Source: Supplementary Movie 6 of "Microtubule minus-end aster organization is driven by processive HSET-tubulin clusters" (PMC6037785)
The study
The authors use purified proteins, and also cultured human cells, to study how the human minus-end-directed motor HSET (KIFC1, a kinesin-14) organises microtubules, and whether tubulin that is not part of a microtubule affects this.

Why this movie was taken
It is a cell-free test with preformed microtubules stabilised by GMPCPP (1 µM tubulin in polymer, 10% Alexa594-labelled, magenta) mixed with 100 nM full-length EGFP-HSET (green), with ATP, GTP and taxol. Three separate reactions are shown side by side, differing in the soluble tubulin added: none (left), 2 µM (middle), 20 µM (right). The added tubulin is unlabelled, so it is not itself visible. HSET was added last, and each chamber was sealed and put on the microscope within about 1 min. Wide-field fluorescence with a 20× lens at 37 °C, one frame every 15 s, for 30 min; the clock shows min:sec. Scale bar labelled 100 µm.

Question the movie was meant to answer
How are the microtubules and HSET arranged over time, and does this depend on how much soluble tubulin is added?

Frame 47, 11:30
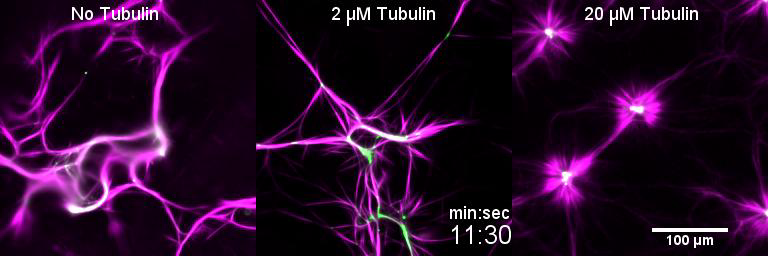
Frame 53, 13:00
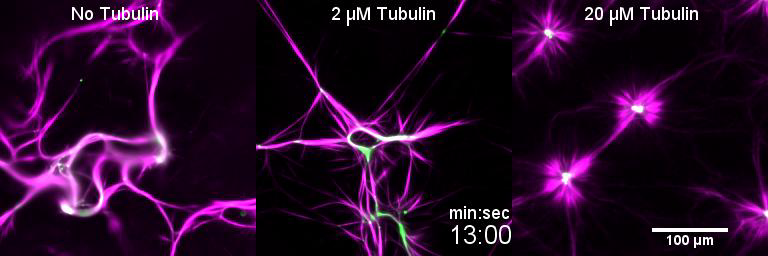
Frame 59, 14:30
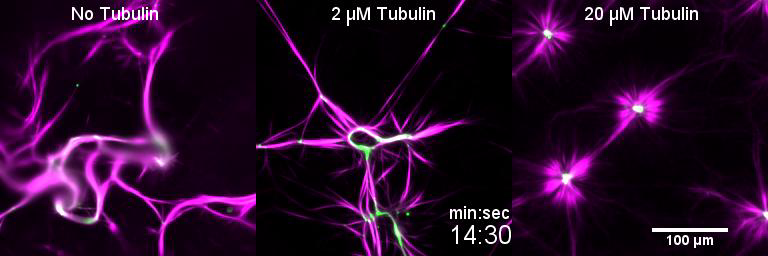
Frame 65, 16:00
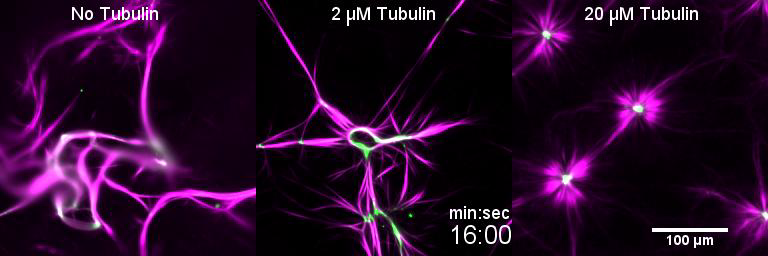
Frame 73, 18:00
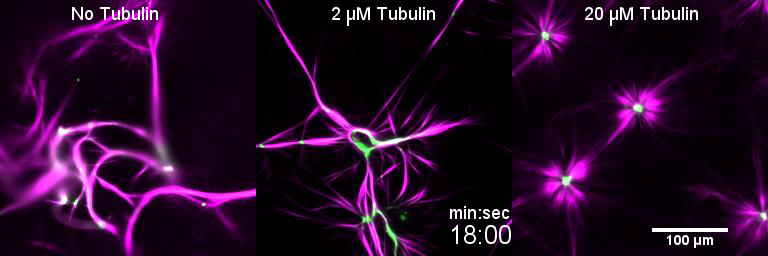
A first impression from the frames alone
Labelled microtubules vacate the aster centre while HSET stays, leaving a motor-rich core in a microtubule-poor ring. Seen: at 08:30–13:00 the centres contain overlapping HSET and microtubule signal. By 22:30 and at 30:00 HSET is a compact spot with weak labelled-microtubule signal beside it, while the outer sheaves remain bright. The earlier notes measured a larger fall beside the core than in the sheaves, so uniform bleaching is a poor explanation. Established: a minus-end motor that focuses filaments should keep the filament ends close to it. Inference: unlabelled tubulin may extend the labelled seeds at the core-facing ends, so HSET follows an invisible new end. Alternatively, filaments are pushed outward, or a dense HSET–tubulin body excludes them. If extension is the cause, the gap would record growth at the focused end, which would be a notable property of the asters.

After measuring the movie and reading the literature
Labelled microtubules thin out around aster motor cores
In the three measured asters of one field, built by the motor HSET with excess unlabelled tubulin, labelled microtubules fade from the centre and the zone around it more than from their outer parts; the cause was not tested.

The cause of this effect could not be tested: the added tubulin is invisible, and the polymerisation-blocked reactions end at 10 min. What follows is a confirmed pattern in three asters of one field, with a tentative reading.

With 20 µM unlabelled tubulin, HSET focuses stabilised microtubules into asters. Between 11:30 and 30:00, in 3 of 3 measured asters, the shell 7-12 µm from the centre loses 59-65% of its background-corrected label, against 23-36% at 18-26 µm. Along the brightest sheaves, the ring falls from about 0.9 to 0.33 of the sheaf peak. The HSET spot stays saturated and compacts slightly, so simple defocus is unlikely. Compression can darken pixels beside a saturated spot, but there was no ring at 11:30 and the loss extends further out. Uniform bleaching cannot give this radial difference; a local bleaching or detachment component can, and every shell loses label while background rises.

Movie 1, where all tubulin is labelled, is the nearest control. At 20 min its core is brighter than its sheaves in 5 of 5 asters (1.05-1.28), against 0.74-0.83 in 3 of 3 here. For the ring the control is weaker: 2 of 5 Movie 1 asters dip, and one (0.64) matches the main movie (0.51-0.67). Thinning of the fan may therefore contribute. QDot structures without soluble tubulin kept bright centres, 4 of 4 by eye. I favour replacement by unlabelled tubulin, at about 45%.

Minus-end extension is only one version. Inner sheaf edges moved outward in 10 of 14 sheaves over the last 7.5 min (median 2.6 µm), but outer edges moved a median of only 1 µm. No outer shell gained label, and early texture shifts were often inward. Rigid outward carriage of seeds is thus not supported. Ring green follows the sheaves and falls less than red, but glare or bleed-through could explain this. In one aster an HSET satellite moved outward with its sheaf. At 2 µM tubulin, loss of label in HSET-rich pixels reversed.

The paper shows this field in Fig. 4a with saturated tubulin, which largely hides the gap, and plots a late contrast fall that no passage I read explains. The nearest work opened, PMC6198040, shows that minus-end growth competes with HSET accumulation; PMC10014072 reports centrally peaked asters. I found no report of this late emptying, in a limited search.

A second-colour soluble tubulin, and the polymerisation-blocked reaction run to 30 min, would decide it.

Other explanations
1. Bleaching, detachment or loosening of labelled filaments, stronger near the core, about 22%. For: every shell loses label and background rises; whole-field contrast falls after about 8.5 min. Against: uniform bleaching cannot give a two-fold radial difference; Movie 1 cores stay bright, though labelled tubulin could refill them. 2. Fan thinning or three-dimensional spreading common to these asters, about 15%. For: ring dip in 2 of 5 Movie 1 asters, where no unlabelled tubulin exists. Against: 3 of 5 have ring ratios of 0.90-1.02, and the core does not dim there. 3. Dense motor body excluding filaments or pushing seeds outward, about 13%. For: core compacts as the ring clears; one satellite moves out with its sheaf. Against: the core does not grow and the gap extends beyond it; Movie 1 cores stay bright. 4. Codec or display effect as the main cause, about 5%. For: saturated green, subsampled chroma, visible blocks. Against: no ring at frame 47 beside the same core; loss extends to 10-13 µm.

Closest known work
Nearest opened: PMC6198040 (passages). HSET forms asters from dynamic microtubules, and fast minus-end growth prevents HSET end-accumulation. Same: motor against minus-end growth. Differs: no labelled-seed gap in the passages read; HSET spreads evenly there. PMC10014072 (opened, passages): asters of stabilised microtubules with Ncd, Kif11 or kinesin-1; tubulin peaks at the centre. Differs: no unlabelled tubulin, no emptying. PMC6037785 (source, opened): same field, gap not described. PMC2867311 (recalled id) was not in the open collection, so not checked. PMC9958361 and PMC12516129: search abstracts only. Left as new: only the late, core-biased loss of label in 3 asters; no mechanism.

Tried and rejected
Whole-panel red stays at 1.60-1.62 million, but this is not evidence against bleaching, because the background rise offsets aster loss. Radial texture tracking was noisy, saturated and inconsistent; early medians in the inner window are inward (-3.3 to -4.0 µm), against outward motion, and no velocity is drawn. 2 µM panel: red in green-bright pixels falls 222→130 and returns to 221 by frame 121 as the loop collapses, so no lasting emptying. No-tubulin panel: red stays 243-255 in HSET-bright pixels, frames 35-106, but saturated and with few pixels late.

